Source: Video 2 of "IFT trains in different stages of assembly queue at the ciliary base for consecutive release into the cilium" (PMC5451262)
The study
The authues tag IFT proteins and motors with fluorescent proteins in the green alga Chlamydomonas reinhardtii, bleach chosen spots with a laser, and follow the fluorescence to study how IFT trains, which carry proteins in and out of flagella, are put together.

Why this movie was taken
It is part of the photobleaching (FRAP) analysis of the IFT pools, the protein accumulations around the two flagella-bearing basal bodies. Two living cells are shown side by side in greyscale. Left: KAP-GFP, a subunit of the anterograde motor kinesin-2, expressed in the fla3 mutant. Right: NG-IFT54 (labelled IFT54-NG in the frame), an IFT-B particle protein, expressed in an ift54 mutant. Brightness reports the tagged protein. In each pair of pools, the one facing right is hit briefly by a focused laser; the other is the unbleached control. TIRF microscope with the beam angled to reach deeper, 10 frames per second, played at 2x speed; printed timer mm:ss, 00:00 to 00:19. No scale bar is visible; the time of the bleach is not stated.

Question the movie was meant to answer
After one pool is bleached, what happens to its fluorescence over time compared with the unbleached pool, for each of the two proteins?

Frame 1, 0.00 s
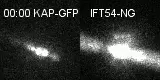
Each cell keeps a reservoir of transport machinery around its two basal bodies, where IFT trains are built before entering the flagella. There, IFT-A and IFT-B particles (IFT54 belongs to IFT-B) join into trains and load kinesin-2, the motor that includes KAP and carries them to the tip. From other work, dynein brings IFT particles back, whereas in *Chlamydomonas* kinesin-2 detaches at the tip and returns largely by diffusion (PMC5662288). Bleaching one pool will test whether its proteins are residents or are steadily replaced, and whether the replacements come from the cell body, the flagella or the neighbouring pool. The unbleached pool controls for exchange between pools and for general fading.

Both pools still look loaded, so the bleach has probably not happened yet. KAP-GFP is concentrated in two nearly touching spots at the flagellar bases, with fainter signal running outward on both sides, as expected for motor inside the flagella. IFT54 likewise fills two merged basal pools, with tagged protein in the flagellum on either side; the haze beside them is probably protein in the cell body. The IFT54 pools and the cores of both KAP spots saturate the display, so modest losses or gains could be hidden in either cell, and the two proteins' brightness cannot be compared directly.

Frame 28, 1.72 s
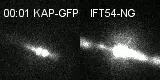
The IFT54 pools appear to be sending material into both flagella while both cells still await bleaching. In the IFT54 cell, a bright swelling next to the pools travels outward along one flagellum during the first second, and a broader, dimmer patch moves outward along the other, as expected of anterograde trains carried by kinesin-2. In that second flagellum the traffic then turns: from about 1 s a small clump and the dim stretches around it shift back toward the base, which fits trains returning on dynein. Separate clumps of IFT54 stand out in both flagella, consistent with protein packed into discrete trains. The flagella also sharpen and the pools shift slightly, so a change in focus or cell position probably contributes. Part of the elongated signal I earlier called a basal pool was probably IFT54 already in the flagellum.

The two KAP-GFP pools stay similarly bright, with only flicker in the fainter flagellar signal. Neither right-facing pool has lost fluorescence abruptly, so these seconds are still the pre-bleach baseline. The IFT54 pools may exchange protein while looking constant, because their display remains saturated.

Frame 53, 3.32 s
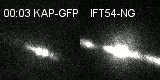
The IFT54 pools exchange trains with both flagella, and neither cell shows a bleach yet. In the right-facing flagellum, the bright IFT54 segment joined to the pool first shortens; a small clump then appears beyond its end at about 2.5 s, and by 3.3 s a longer bright stretch lies farther out, separated from the base by a dim gap. This is best explained by one or more trains leaving the base on kinesin-2. It also supports the view that the tapered end of the "pool" was largely protein inside the flagellum, so its shortening is not the bleach.

In the opposite flagellum the traffic runs mainly the other way: IFT54 clumps and the gaps between them shift toward the base through most of this interval, as expected of dynein-driven return. IFT54 then builds up just outside that pool from about 3 s. The arriving protein probably contributes much of this, although a new train entering could add to it.

KAP-GFP stays concentrated in two similarly bright pools. Its weak flagellar signal only flickers, so this cell does not reveal whether individual trains carry motor outward in step with IFT54.

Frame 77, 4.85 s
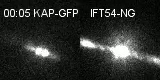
The IFT54 cell launches more trains from its base, and neither cell shows a bleach yet. In the right-facing flagellum, the bright IFT54 segment touching the pool separates by about 4.1 s, then dims and spreads as its signal shifts outward. The clump ahead of it reaches the edge of the view first, as expected of successive trains carried by kinesin-2.

In the opposite flagellum, the build-up outside the pool also detaches and approaches the IFT54 already farther out, so at least part of it leaves as a train, whatever returning protein contributed to it. A small clump then lies closer to the base at 4.6 s than at 4.3 s. The signal here runs mainly outward during this interval, so it is more likely another train leaving than one returning.

As these stretches clear, the saturated basal signal shrinks to a compact, rounded core. The loss occurs gradually on both sides, unlike a laser hit on one pool. The two IFT54 pools are not resolved within this core.

KAP-GFP stays in two similarly bright pools, still giving a pre-bleach baseline.

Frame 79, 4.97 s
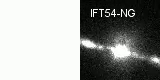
The KAP-GFP cell is probably being bleached now: its whole image goes uniformly white, from laser light flooding the camera or a blank frame inserted to mark the pulse. This is not a rise in KAP, and neither pool can be read. Bleaching should destroy GFP's fluorescence while leaving the motor subunit in place, so kinesin-2 in the targeted pool would go dark rather than leave. Any later regain of signal would therefore mean that unbleached KAP is arriving, either as dark KAP departs or by adding to the pool. A matching loss in the neighbouring pool could point to exchange between them, unless the laser also hit it directly.

The IFT54 cell has not visibly been bleached. Its basal core remains saturated, and clumps of IFT54 persist in both flagella with only small shifts, too slight over this interval to identify another train departure.

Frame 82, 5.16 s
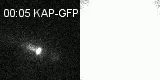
The laser has erased the KAP-GFP signal of the right-facing pool: as the image returns, that pool has sunk almost to background while its neighbour stays bright. A loss this abrupt and local fits destroyed GFP rather than departing kinesin-2, so the motor is probably still there but dark. The neighbouring pool, almost touching it, was largely spared, giving a usable control. It also suggests that little KAP moved between the two during the pulse, although that is too brief to rule out slower exchange. Beyond a dark gap, a faint patch of KAP survives in the right-facing flagellum, probably just outside the laser spot.

The IFT54 cell is now being hit, and its pools cannot be read. Its white image keeps grainy grey corners, which favours real laser light over the inserted blank frame I considered earlier. Just before the pulse, IFT54 clumps still occupied both flagella, so trains remain there as a possible source of unbleached protein.

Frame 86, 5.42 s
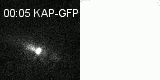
The bleached KAP pool stays mostly empty of fluorescent motor over this quarter second, while its unbleached neighbour remains a bright, compact spot. Soluble protein can cross such a short distance within a fraction of a second, so the lasting contrast suggests that most KAP is held at each basal body, probably bound to docking sites or assembling trains, rather than mixing freely between the pools. The control spot is near display saturation, however, so a small loss from it could be hidden.

A faint haze grows beside the control pool, where the bleached pool lies, by about a tenth of that pool's pre-bleach display level, while the flagellum just outside and the control do not brighten in step. It could be the first unbleached kinesin-2 arriving, though so short and weak a rise does not yet establish recovery. KAP beside the control pool, toward and into the other flagellum, only flickers.

The IFT54 cell is still flooded by laser light, so neither its bleach nor its trains can be judged.

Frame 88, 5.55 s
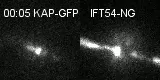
The IFT54 cell now has one darkened pool beside an intact one: as the laser flood ends, the right-facing pool is nearly empty of fluorescence while its neighbour still saturates the display. As with KAP, so local a loss fits bleached tags on IFT-B particles that probably remain in place. It also separates the two pools that the saturated core had merged.

Fluorescent IFT54 survives on the far side of the gap, as a dim stretch near the base of the right-facing flagellum and a brighter clump farther out; the other flagellum also keeps its long bright stretch. The bleached pool could therefore be refilled by returning trains, by the haze of IFT54 probably in the cell body, or by the neighbouring pool. The haze has itself dimmed by about a third, although part of that may be lost glow from the bleached pool. New trains built from bleached particles would leave dark.

The bleached KAP pool is still faint, but its haze has kept growing, so fluorescent kinesin-2 is probably starting to arrive within half a second of the pulse. The flagellum just outside does not brighten with it, and the slight dimming of KAP elsewhere is within flicker.

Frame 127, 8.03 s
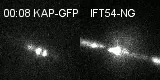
The bleached basal body is reloading with fluorescent kinesin-2 within about three seconds. KAP-GFP forms a faint spot by 6.0 s, is distinct by 6.4 s and nearly matches its neighbour by 8.0 s. This shows binding sites turning over or still filling, so KAP's retention at the base is brief. The adjoining flagellum holds too little visible signal to be an obvious source, and diffusive return from a full-length flagellum takes tens of seconds in other work (PMC5662288). The control pool does not visibly dim, although saturation could hide a loss; diffuse motor in the cell body probably supplies most of the recovery.

The IFT54 pool recovers less and in steps that follow arrivals. The stretch of IFT54 that survived just outside the gap shifts inward, and the pool brightens between about 6.4 and 6.8 s as it reaches the base. Another clump comes in close to the base by 7.6 s, and the pool brightens again by 8.0 s. This timing fits returning trains delivering IFT54 on dynein, though supply from the cell body or neighbour could add to it. The pool is still grainy beside its saturated neighbour. In the opposite flagellum, a clump shortens into the unbleached pool between 6.0 and 7.2 s, which also fits dynein-driven return. The bulge there at 8.0 s could be an arrival or a departure.

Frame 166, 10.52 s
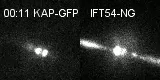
The two pools now differ sharply: the bleached KAP pool has refilled, while the bleached IFT54 pool is only partly restored. By about 8.9 s the KAP-GFP spots nearly match, then stay paired, so the control and refilled pools may both be in rapid balance with a larger supply of motor.

The bleached IFT54 pool brightens a little more up to about 8.5 s, then holds at a grainy level below its saturated neighbour. During this plateau the adjoining flagellum is dim near its base, as expected if bleached trains have entered it and few fluorescent ones are arriving. Little visible IFT54 is therefore gained from the cell body or neighbour during these two seconds, unless losses balance it. Farther out, bright IFT54 extends inward, reaching near the base by 10.1 s, and a small clump at its inner end moves closer still by 10.5 s, which favours dynein-driven return.

The unbleached pool keeps sending out bright trains: the 8.0 s bulge separates outward, so it was probably a departure, and more clumps follow. Some basal build-up later could be returning IFT54.

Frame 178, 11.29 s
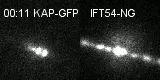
Both bases are handling incoming and outgoing cargo at once, and a returning train probably helps refill the bleached IFT54 pool. In the right-facing flagellum, the inner clump moves inward and merges with that pool at about 10.9–11.2 s, as expected of an arrival on dynein. The pool steps up from grainy to nearly saturated at just that moment, after two seconds of little change, and comes close to its neighbour's display level. In another movie of this study, bleaching the trains that would return to one basal body drains its IFT54 pool faster than its neighbour's, which fits the same supply route. The cell body or the neighbouring pool may add to this, and saturation prevents a claim of full recovery.

In the opposite flagellum, a bright IFT54 stretch shortens into a clump that moves steadily toward the base. Meanwhile the unbleached pool bulges outward and a small clump separates, probably a new train.

KAP strengthens beside its control pool and forms a short outward projection by 11.2 s, probably kinesin-2 entering that flagellum with a train. The two KAP pools stay matched.

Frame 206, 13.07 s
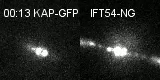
Returning trains appear to deliver IFT54 to both basal bodies, and the bleached pool now looks reloaded. In the right-facing flagellum, the inner clump moves inward and merges with that pool by about 11.9 s, with a second clump following but dimming as it approaches. By 13.1 s the formerly bleached pool is a rounded, saturated lobe beside its neighbour, so it has regained much of its IFT54, more slowly than KAP; saturation still hides any remaining deficit. The flagellum just outside stays dim, so no bright train has visibly left this pool. Its next trains may still contain bleached particles, or there may simply be a gap between launches.

On the other side, the inbound clump joins the unbleached pool between 11.6 and 12.2 s. The tapered stub left there then narrows at its neck into a separate clump, probably a train about to enter, though leftover returning protein is possible.

The two KAP pools remain matched, and the motor signal beside the control persists without visible outward travel.

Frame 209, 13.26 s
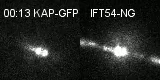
The unbleached basal body probably has a train entering its flagellum. The separate IFT54 clump just outside its pool, seen at 13.1 s, pulls slightly farther away at first. It then becomes a dimmer, drawn-out stretch whose outer end lies farther from the base, with signal also filling the gap behind it. Outward movement of the leading end favours kinesin-2-driven entry over leftover returning protein, and the trailing signal could be the rear of the same train or more IFT54 following it. Two tenths of a second is short, however, and other bright spots also soften slightly, so a small change in image sharpness could account for part of the spreading.

The bleached IFT54 pool stays saturated beside its neighbour, with its flagellum still dim near the base, so no bright train has yet visibly left it. Both KAP pools remain similarly bright, and the slight blurring between them does not establish exchange.

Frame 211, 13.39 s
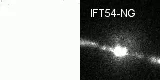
The KAP-GFP cell is probably being bleached a second time: its view floods white just as it did at the first pulse, so neither pool can be read and this is not a rise in motor. The bleached pool had matched its neighbour again before this flash. A second hit would therefore test whether the basal body can reload with fluorescent kinesin-2 repeatedly. Another quick, full recovery would point to a large reserve of unbleached motor, probably in the cell body, and would argue against laser damage to the docking sites. A weaker one could mean that the fluorescent supply is being used up, or that the sites are injured.

The IFT54 cell is not yet hit. Beside its unbleached pool, the emerging clump lies slightly farther out and the dim gap ahead of it narrows, weakly supporting a train entering on kinesin-2. The formerly bleached pool stays saturated, and its flagellum carries only faint signal near the base, still without a bright departing train.

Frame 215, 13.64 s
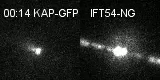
The second pulse has emptied the right-facing KAP pool of fluorescence again: as the flood clears, one compact control spot remains, with KAP trailing only toward its own flagellum. The kinesin-2 that refilled the bleached pool was therefore held locally at that basal body, much like the original motor, rather than mixing freely with the neighbour. The control spot also shrinks and dims this time, by at least a tenth of its display level, so the pulse probably clipped it or its supply; it is no longer an untouched reference. The faint KAP patch that survived the first hit in the right-facing flagellum is not visible now, so that flagellum is an even less likely source for the next recovery.

In the IFT54 cell, which has not been hit again, the clump outside the unbleached pool shifts steadily outward and separates from the base. This strengthens the case for a train entering on kinesin-2, and the weaker signal left behind may be another one forming. The formerly bleached pool stays saturated, and its flagellum remains dim near the base, without a clear departing train.

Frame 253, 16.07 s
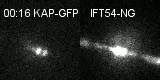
The right-facing basal body reloads with fluorescent kinesin-2 a second time, but more slowly. KAP-GFP reappears faintly by 14.0 s, forms a distinct spot by 14.5 s and is bright but still dimmer than its neighbour at 16.1 s. Two seconds after this pulse it stands at about three quarters of its neighbour's display level, against nearly nine tenths after the first, even though the neighbour is now dimmer. The binding sites still work and unbleached motor remains, but the fluorescent supply is probably smaller; injury to some sites is also possible. The adjoining flagellum shows no clear KAP, which again favours the cell body as the source, although the near-saturated control could conceal some exchange.

In the IFT54 cell, trains keep returning to the once-bleached pool: one patch moves in, reaches it by about 14.9 s and then fades, and a clump farther out follows, reaching the base by 16.1 s, as expected of dynein-driven return.

At the unbleached pool, the earlier train moves farther out. IFT54 then builds up at the flagellar entrance, staying there as a bright projection until about 15.7 s. It may be a train assembling or waiting to enter, with returning protein adding to it. By 16.1 s it shortens as a dim stretch appears outside, possibly a departure.

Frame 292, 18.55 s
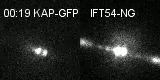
The basal body hit twice regains much of its kinesin-2 signal but falls short of its first recovery. KAP-GFP there is still visibly dimmer than its neighbour at 16.5 s and three seconds after the pulse, at about four fifths of the neighbour's display level, and it creeps up only to nearly nine tenths by 18.6 s. After the first pulse it passed that level within three seconds. KAP beside the control pool is fading as well, so much of the shortfall probably reflects fewer fluorescent motors left in the cell, although damaged docking sites are not excluded. Turnover is still fast, with much of the signal restored in seconds.

The unbleached IFT54 pool releases the material held at the flagellar entrance: a clump separates by 16.8 s and travels steadily outward, leaving a compact pool and a dim gap by 17.3 s, as expected of a train carried by kinesin-2. A new clump beside that pool at 18.6 s could be the next departure or a return.

At the once-bleached pool, the inbound IFT54 merges by 16.5 s and its projection then fades. The pool remains a saturated lobe matching its neighbour, with no clear bright departure. Merging shows that protein arrives at this base, not whether it is reused there or first disperses into the cell body.

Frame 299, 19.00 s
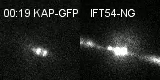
The unbleached IFT54 pool launches material in quick succession. The dim clump left open in my last note moves steadily outward, so it was a departure, probably a small train on kinesin-2. Behind it, the pool bulges at the flagellar entrance by 18.7 s, and by 19.0 s the bulge has narrowed at its neck into a bright clump, probably a larger train leaving the base. Farther out in the same flagellum, a broad IFT54 patch shifts inward, as expected of dynein-driven return, so the flagellum carries traffic both ways.

The once-bleached pool stays saturated beside its neighbour, with only faint signal just outside and still no clear bright departure. Its reloading with IFT54 is therefore visible, but its return to launching fluorescent trains is not.

The KAP pools remain paired, with the twice-bleached one slightly dimmer and both well below their brightness at the start. The movie thus ends with fluorescent protein replaced at the bleached basal bodies within seconds, KAP after its first bleach visibly faster than IFT54; saturation and single cells prevent exact rates or a firm source.

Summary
*Chlamydomonas* assembles IFT trains at its two basal bodies from IFT particles and kinesin-2, which carries the trains outward; other work shows dynein brings them back. IFT54 clumps left the pools along both flagella before the bleach (0–4.9 s), with some already returning, and inward-moving clumps kept joining both pools afterwards (6–16.5 s). The laser darkened one KAP pool at about 5.0 s and one IFT54 pool at about 5.2 s, while each close neighbour stayed bright. KAP began to reappear within half a second, reached about nine tenths of its neighbour's display level by 8.0 s and nearly matched it by 8.9 s. A second hit at 13.4 s emptied that pool again and dimmed its neighbour; this recovery was slower, about four fifths of the neighbour at 16.6 s and under nine tenths at the end. IFT54 returned more slowly and in steps, at about 6.4–6.8, 7.8–8.4 and 10.9–11.2 s, most of them as inward-moving IFT54 reached the base; it was partial at 10.5 s and near display saturation by 12 s. The pools are therefore probably way stations, each holding protein locally for seconds: KAP probably draws on the cell body, IFT54 at least partly on returning trains. The unbleached IFT54 pool kept launching trains until the end; no clear bright train left the refilled one. Times are frame labels, which run about 4% behind the printed clock.

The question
Both proteins reload into the bleached pool within seconds, KAP faster (about 3–4 s after its first bleach) than IFT54 (about 6–7 s to near its neighbour's display level), while the unbleached pools stay bright, apart from the KAP control's drop at the second pulse. The movie answers this partly: clearly that recovery occurs and, in these cells, which is faster, but not how complete it is or exactly where the protein comes from. The best evidence is 5.16, 8.03, 10.52, 13.64 and 16.07 s for KAP, and 5.55, 8.03, 10.52, 11.29 and 13.07 s for IFT54. Saturation hides remaining deficits. Both KAP spots are dimmer at 19.0 s than at 10.5 s, so matching the control need not mean full recovery.

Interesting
1. The KAP pool recovers twice, the second time more slowly and less fully. Fluorescent motor may be running down, as the fading control and flank suggest, or some docking sites may be damaged. I am fairly confident of the difference, less of the cause. Another KAP-GFP cell of this study, also bleached twice, likewise regained less the second time. Bleaching the cell body alone, with unsaturated imaging, would separate the two.

2. The IFT54 pool steps up as inward-moving IFT54 arrives, suggesting that returning IFT-B feeds the pool it reaches. In the study's movie of continuous tip bleaching, the IFT54 pool at the base of the bleached flagellum lost more than half its signal while its neighbour lost about a fifth, which agrees. Confidence is moderate, since overlap of an arriving clump with the pool can mimic gain. Many cells, aligned to arrivals, would test it.

3. The refilled IFT54 pool shows no clear bright departure through 19 s, over 13 s after its bleach, although its neighbour launches several. In another NG-IFT54 cell of the study the first bright departure came about 7 s after bleaching. Bleached trains may leave first, new ones may need seconds to assemble, or launches may pause. Confidence is low. Kymographs from many cells, timing first bright trains against launches from the control pool, would distinguish these.

4. IFT54 lingers as a projection at the unbleached pool's flagellar entrance (about 15–16 s), and material there separates and travels outward by 16.8–17.3 s. This could be a train waiting for motor or for passage through the transition zone. Confidence is moderate, since returning protein may contribute. Two-colour imaging of KAP and IFT54 in one cell, with and without a temperature-sensitive kinesin-2 block, would test it.

